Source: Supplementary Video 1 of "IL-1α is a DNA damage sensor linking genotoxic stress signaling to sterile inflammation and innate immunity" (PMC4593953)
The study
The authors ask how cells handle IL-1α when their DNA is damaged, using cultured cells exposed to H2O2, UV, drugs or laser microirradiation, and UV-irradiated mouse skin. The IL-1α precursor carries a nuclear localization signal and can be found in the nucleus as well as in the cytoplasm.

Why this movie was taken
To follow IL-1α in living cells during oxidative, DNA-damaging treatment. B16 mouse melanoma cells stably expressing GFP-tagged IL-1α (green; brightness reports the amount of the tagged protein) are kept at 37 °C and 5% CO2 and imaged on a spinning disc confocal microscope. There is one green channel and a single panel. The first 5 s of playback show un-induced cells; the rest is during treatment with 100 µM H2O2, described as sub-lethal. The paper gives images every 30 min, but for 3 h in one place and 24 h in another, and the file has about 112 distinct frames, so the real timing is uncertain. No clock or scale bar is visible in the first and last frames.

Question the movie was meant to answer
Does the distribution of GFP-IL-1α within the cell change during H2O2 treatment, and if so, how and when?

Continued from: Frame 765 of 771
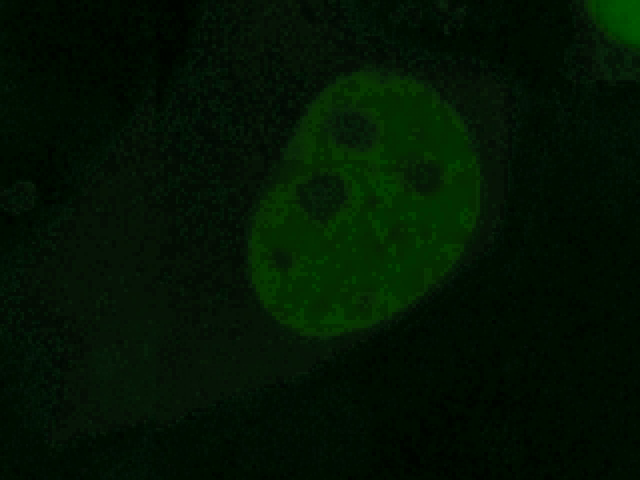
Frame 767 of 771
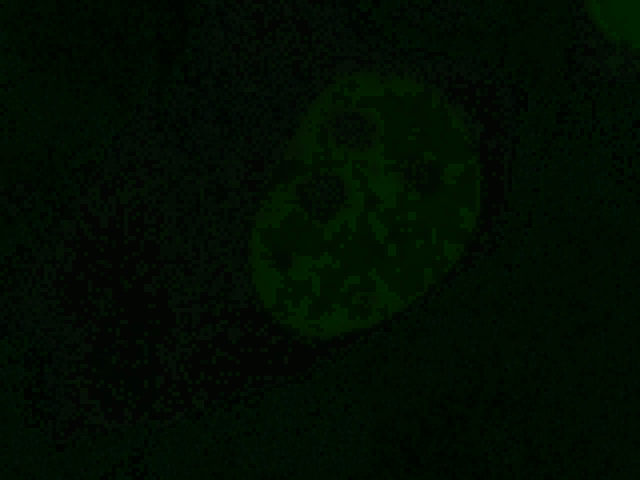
The melanoma cell shows no visible biological change. The nucleus, its cytoplasm and the neighbour's nucleus keep darkening together within a couple of frames while their outlines stay put, which supports the earlier reading of a fade-out at the end of the video rather than loss of GFP-IL-1α.

The nucleus now looks mottled, but the angular patches are coarse intensity steps in a nearly black image and should not be read as a return of the rounded foci seen earlier. Likewise, the surroundings appearing as bright as or brighter than the cytoplasm is no evidence of secreted IL-1α. The three large nucleoli still exclude the protein in the same arrangement, and the nucleus remains brighter than the cytoplasm.

The answer therefore rests on earlier frames: GFP-IL-1α clustered transiently in the nucleus, probably during H2O2 treatment, then returned to a diffuse, mainly nuclear pool. Later both compartments gained signal, the cytoplasm proportionally more, so the nuclear lead fell from about sevenfold at the start to about fourfold before the fade. That is a shift in balance, not demonstrated net export.

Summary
The melanoma cell stores GFP-IL-1α mainly in its nucleus, probably through active import, while nucleoli exclude it. In the probable un-induced period (frames 25-107) the pool is diffuse and fades by about a sixth. Foci first appear near frame 159, probably soon after H2O2 addition. By frame 211 about ten hold nearly a fifth of the nuclear signal, gathered without loss from the section. By frame 281 they hold nearly a third; two have joined into a rod and another has split, while the cell draws in and the nucleus develops a bay. The nucleus then loses about a quarter of its signal, and between frames 349 and 351 all foci vanish in one image step, leaving a dim, even pool. The nucleus is oval again by frame 457 and brightens until about frame 640 to above its starting level. From about 509 the cytoplasm brightens too, proportionally more than the nucleus. The darkening from about frame 763 is a video fade.

The file shows about 44 successive images, each held for 17-18 frames. At the stated 30 min they would span about 22 h, which fits the 24 h description better than 3 h; the foci would then last about 5 h. No clock confirms this.

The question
Largely answered for one nucleus. GFP-IL-1α is diffuse at first, focal from about frame 159 to 349, and diffuse again from 351. This fits a transient response to H2O2, but the addition is not marked and a focal shift may contribute to the abrupt end. The balance also changes later: the nucleus falls from about seven times the cytoplasm at the start to about four times at frames 700-750, the exact ratio depending on background. The supplement calls this movie nuclear/cytoplasmic shuttling. The relative shift is compatible with that, but both compartments gain during most of it, so net export is not shown; synthesis outpacing import would look alike. The movie lacks an untreated control and cannot show whether the foci mark DNA damage.

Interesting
The foci join, split and disappear, yet do not return when the nuclear pool is brighter, so abundance alone probably does not drive clustering. Damage is one candidate: in the paper's laser movies the same protein builds a line along the irradiated track within about 3 min, while a neighbouring nucleus in one of them stays even. Condensates or clustered chromatin are others. I am confident in the clustering, less in the mechanism. FRAP, a DNA dye with γH2AX or 53BP1, and mutants lacking the propiece would test this.

The nucleus develops a bay beside a growing GFP-positive cytoplasmic cluster as the cell rounds up, and bay and cluster largely disappear by frame 351. Centrosome-linked cytoskeletal pressure could cause the bay; the link is a guess, as focus could contribute. Centrosome, microtubule and lamin markers, z-stacks and cytoskeletal inhibitors would test it.

The late rise appears in both expressing cells while GFP-poor surroundings hardly change, so brighter illumination is an unlikely sole cause. Synthesis, slower turnover or focus could explain it, with reduced import or faster exit tilting the balance. Cycloheximide, an export inhibitor such as leptomycin B, a co-expressed reference protein, endogenous tagging and untreated controls would separate these.

